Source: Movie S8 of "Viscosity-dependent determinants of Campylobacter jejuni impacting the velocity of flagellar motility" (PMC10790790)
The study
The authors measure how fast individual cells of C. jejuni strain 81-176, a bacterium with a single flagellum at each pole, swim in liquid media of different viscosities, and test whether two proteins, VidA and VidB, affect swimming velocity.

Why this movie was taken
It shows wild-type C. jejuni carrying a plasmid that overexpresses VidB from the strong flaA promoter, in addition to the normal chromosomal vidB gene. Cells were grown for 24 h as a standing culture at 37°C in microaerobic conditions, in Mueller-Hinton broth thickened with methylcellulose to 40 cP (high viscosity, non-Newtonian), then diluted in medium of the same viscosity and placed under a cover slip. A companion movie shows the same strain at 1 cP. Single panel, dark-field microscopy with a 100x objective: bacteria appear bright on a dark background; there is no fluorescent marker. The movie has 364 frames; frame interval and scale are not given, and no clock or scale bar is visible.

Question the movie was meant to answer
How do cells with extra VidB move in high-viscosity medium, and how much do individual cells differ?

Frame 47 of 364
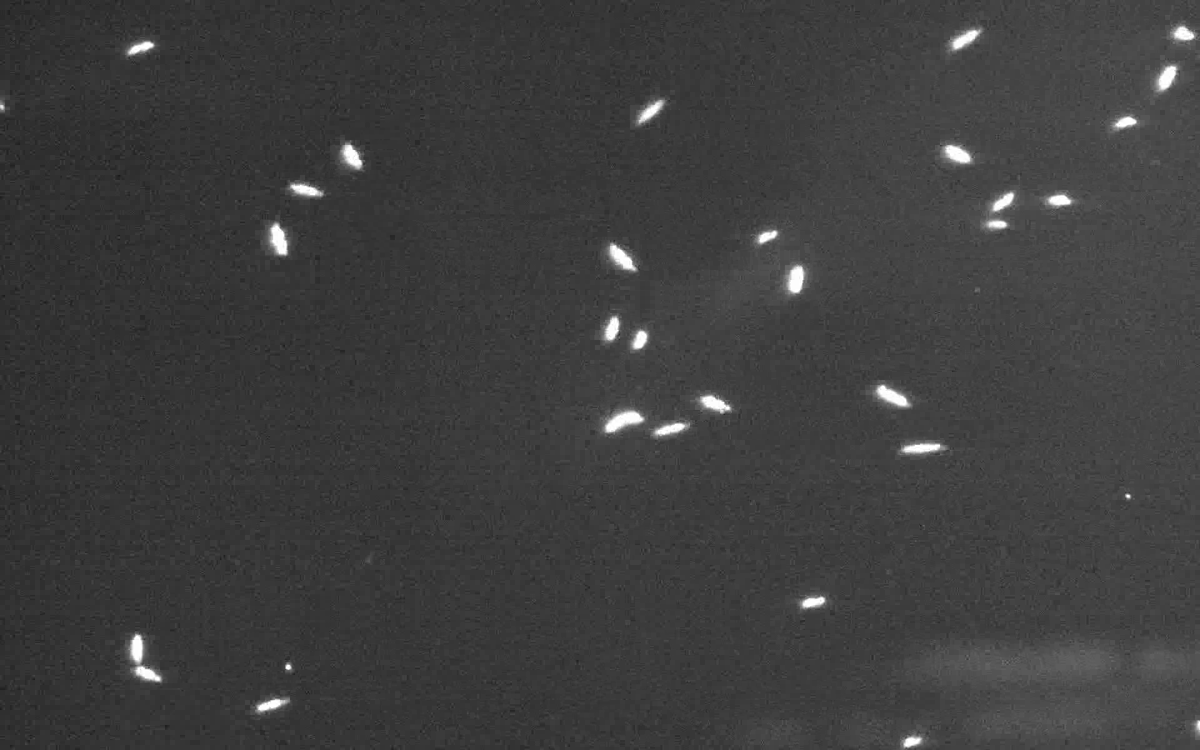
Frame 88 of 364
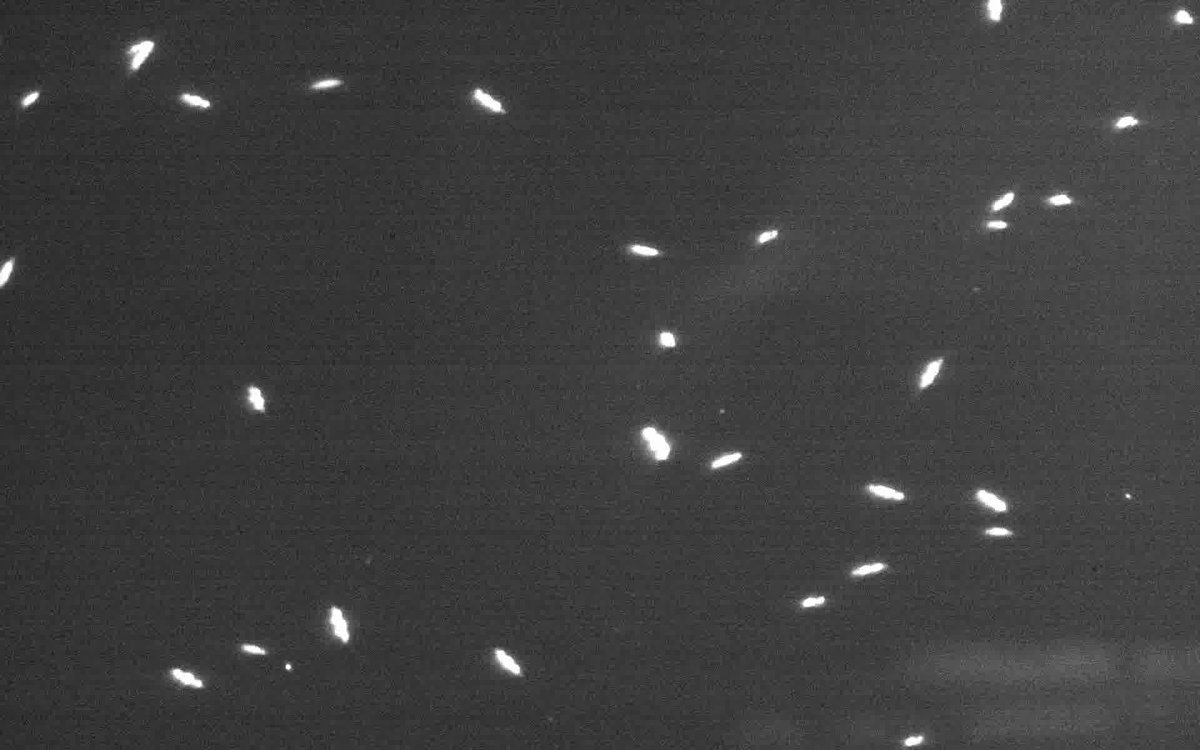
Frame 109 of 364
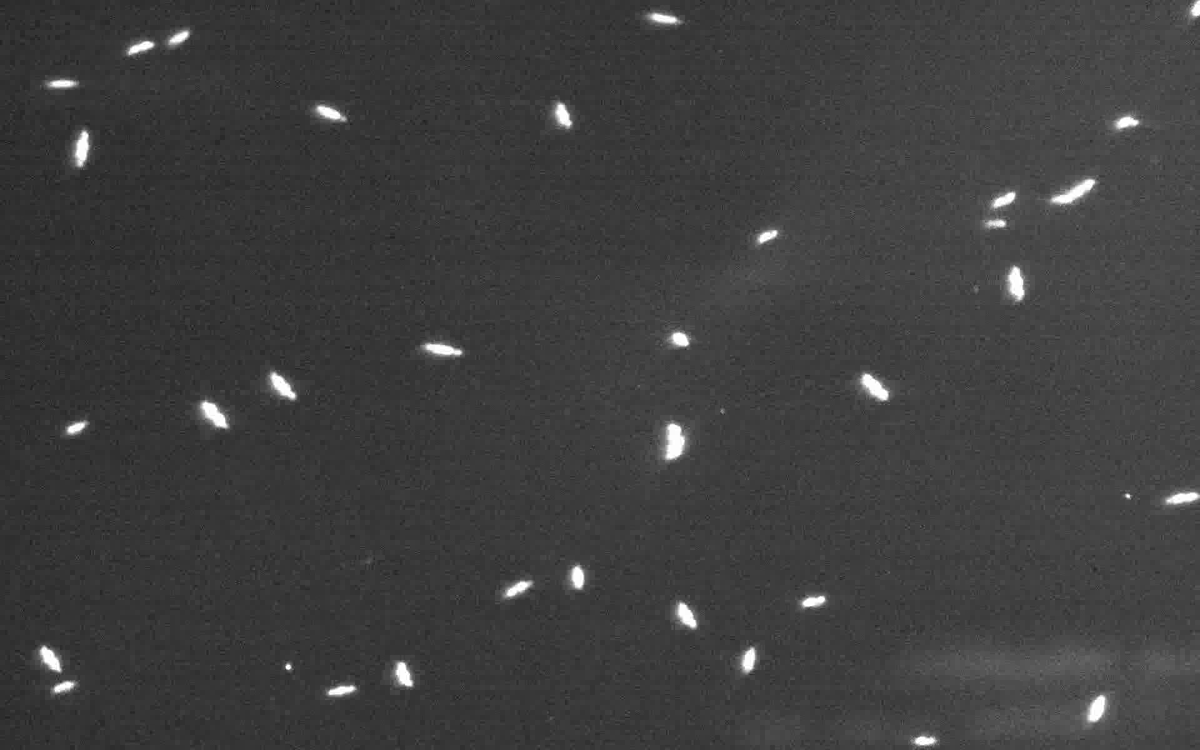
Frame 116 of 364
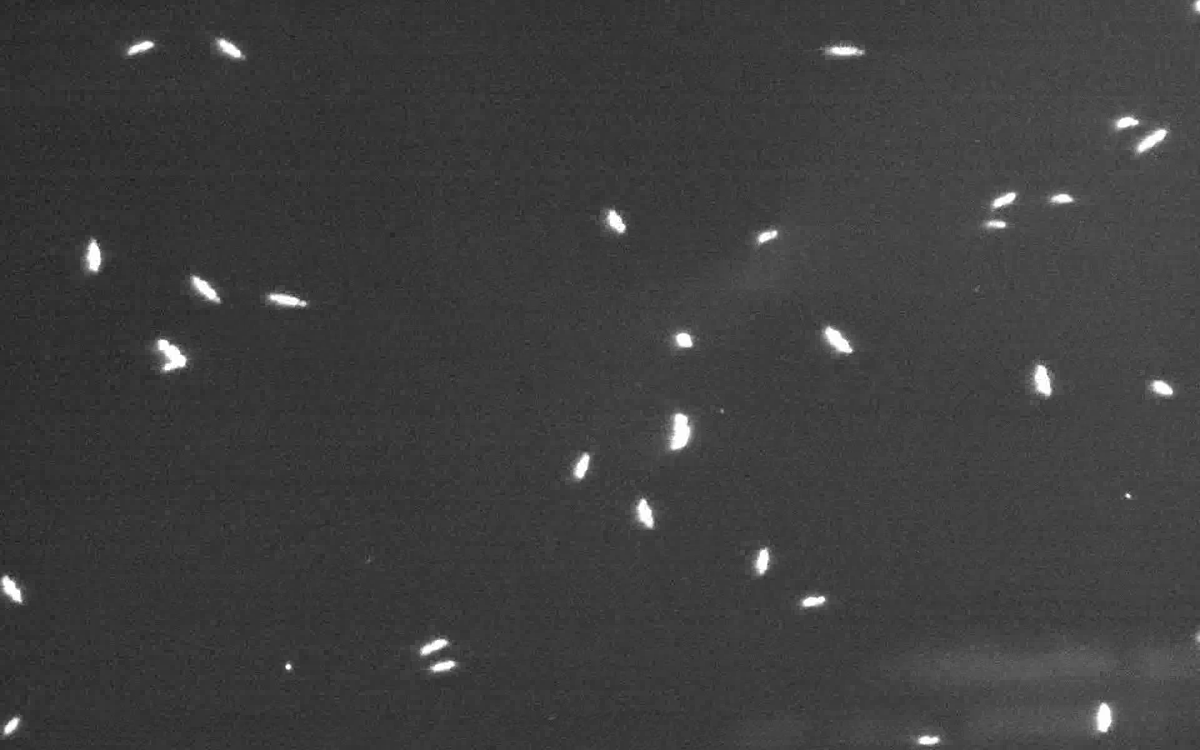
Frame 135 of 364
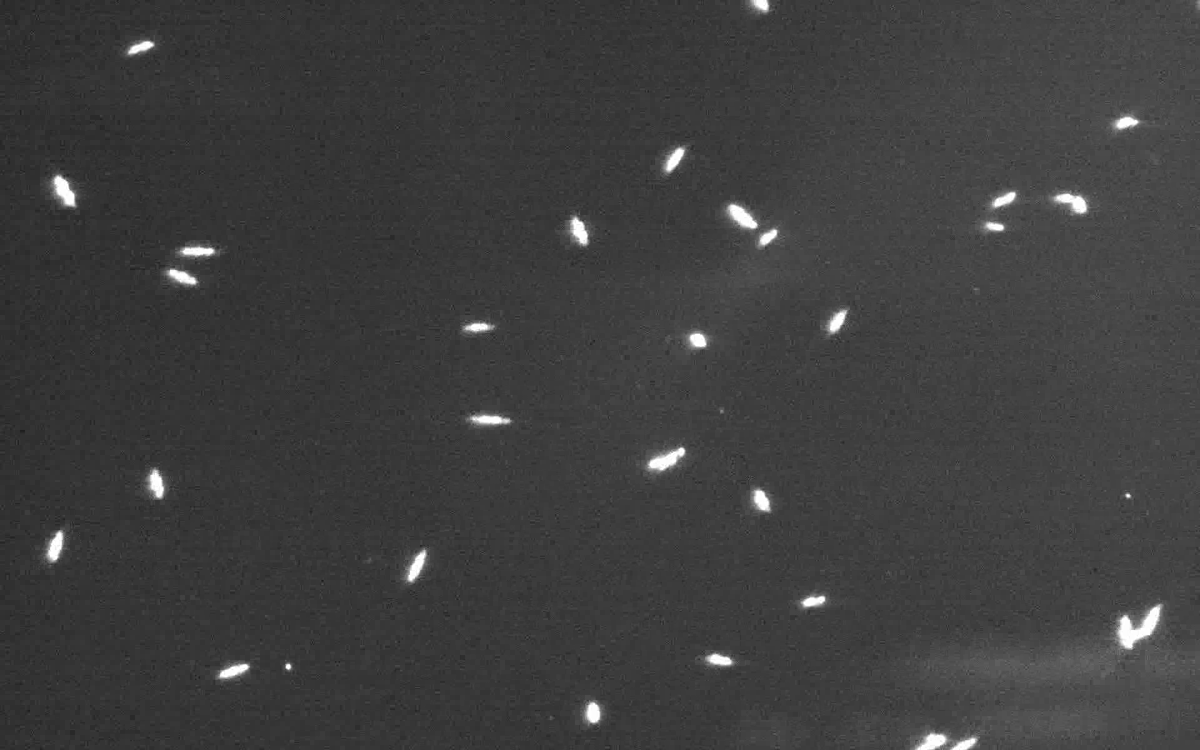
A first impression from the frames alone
The circling cell turns unevenly while its loop centre is carried by the drift. The cell repeats the same arched silhouette near frames 42–47, 172, 249 and 353–357, so successive turns take very roughly 125, 77 and 105 frames. It nearly stops turning around frames 63–73 and 301–322, yet the sense never reverses. At matched orientations it has moved almost only in the drift direction. The advance per frame is lower in the first turn and close to the small loose cell's rate in the next two. This supports drift added to self-driven circling and shows that the drive itself fluctuates. Inference: motors or joined sister cells push unequally and intermittently, or the glass brakes the turn. Its slower first-turn advance could mean partial attachment at the start.

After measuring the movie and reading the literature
Circling cell stops turning when swimming backward
One large curved Campylobacter cell circles unevenly because it turns clockwise in every forward run and almost stops turning in the short backward runs between them.

What cannot be tested comes first: no flagella, septum or height above the glass is visible, so the cause of this behaviour is inferred, and it rests on one cell.

The large curved body in Movie S8 circles clockwise for about three and a half turns, unevenly: 136, 76 and 108 frames at the arch phase the first reader used. The arch keeps its convex side fixed relative to the tracked axis, so a rigid shape is rotating in the image plane. The loop is carried rightward at close to the small loose cell's rate. The slow first-turn advance needs little explanation, since that reference cell was itself still until about frame 42.

The reader saw a fluctuating drive. Tracking shows that the cell repeatedly reverses along its long axis. Seventeen of 17 forward episodes turn clockwise and together give about 1190 of 1257 degrees. Fifteen backward runs of at least three frames give only about 60 degrees clockwise: ten slightly or clearly clockwise, four slightly anticlockwise, one zero (unsmoothed). Smoothed rates of -4.5 and -1.0 degrees per frame overstate backward turning. The stall at frames 57-76 is one backward run with no net turn; that at 292-331 is rapid alternation. Contours on raw frames show the shuttling. Direction predicts turning far above shifted controls (0.73 against 0.27). Neighbours do not explain it, and orientation adds only a modest part.

Some measurements speak against a simple story. Forward turning differs between turns at similar speed, so adhesion or height may contribute. Backward runs are shorter and slower than forward ones, which does not fit an equal exchange of flagella. Among 26 other reversing tracks, 16 keep their turning sense and 10 do not, so there is no general rule. No clear second case appeared in five other movies.

A simple reversible swimmer should unwind its turn on backing up; H. pylori near glass flips its circling sense (PMC7834020). My inference is that a bent body's own turn, which reverses, roughly cancels a surface-induced turn that survives when C. jejuni exchanges its flagellar roles (PMC7332011). Two joined, unequal sisters remain a serious alternative: the body is larger than most swimmers.

The source paper reports speed only; its text passages, Fig 7 and supplement text do not describe this cell, circling or reversals. Back-and-forth swimming is known for this species. What is left as new is one cell's turning resolved by run direction. Nothing ties it to extra VidB.

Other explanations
1. Fluctuating drive without reversal (reader; about 10%): against, axial velocity changes sign in 15 backward episodes, and the 57-76 stall is moving at 1.65 px/frame. Some variation of forward turning remains unexplained.
2. Two joined sisters pushing unequally (about 35% as the body's identity; compatible with gating): for, 41-43 px long and about 560 px area against motile-track medians 35 px and 383, lobed outline, no visible roll, unequal forward and backward runs. A predivisional single cell is not excluded; pixels saturate.
3. Glass braking or partial attachment (about 15%): could explain slower forward turning in turn 1; does not explain the stalls, which are moving phases.
4. Shear or orientation (about 5% as main cause): orientation alone explains 10% of turning, 23% within forward runs.
5. Neighbours (about 3%): 56.9 px before 15 backward onsets, shifted null 57.6 (50.5-66.7).
6. Artefact: no duplicated frames; three drift models agree; contours move bodily. Filter leakage affects the backward rate, as stated, and not the forward result.

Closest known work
PMC7332011 (opened), nearest: C. jejuni 81-176 reverses in viscous medium by swapping the wrapped flagellum; it also reports occasional slower reversals with the leading filament pulling. Same: species, viscous medium, back-and-forth runs. Left as new: turning of one bent, circling cell resolved by run direction.
PMC7834020 (opened in passages): H. pylori near glass circles clockwise as pusher and anticlockwise as slower puller. Same: direction sets turning, backward is slower. Differs: there the sense flips, here turning nearly stops.
PMC6158295 (opened in passages): bipolar H. suis, straight or curved helical runs.
PMC6356978 (not opened; abstract opening): two-flagellum swimmer model near surfaces.

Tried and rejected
Claim that backward runs still turn clockwise: dropped, because unsmoothed angles give 10 clockwise, 4 anticlockwise and 1 zero of 15. General same-sense rule: not supported (16 of 26 other tracks). A 14-frame wobble may come from the filter. Mean swimmer velocity was too noisy for drift. Neighbour cause rejected. First tracker lost the cell after frame 166, replaced. Movie S7 reversers follow wide arcs with stalls. Tests not possible here: flagella, septum, height above glass.

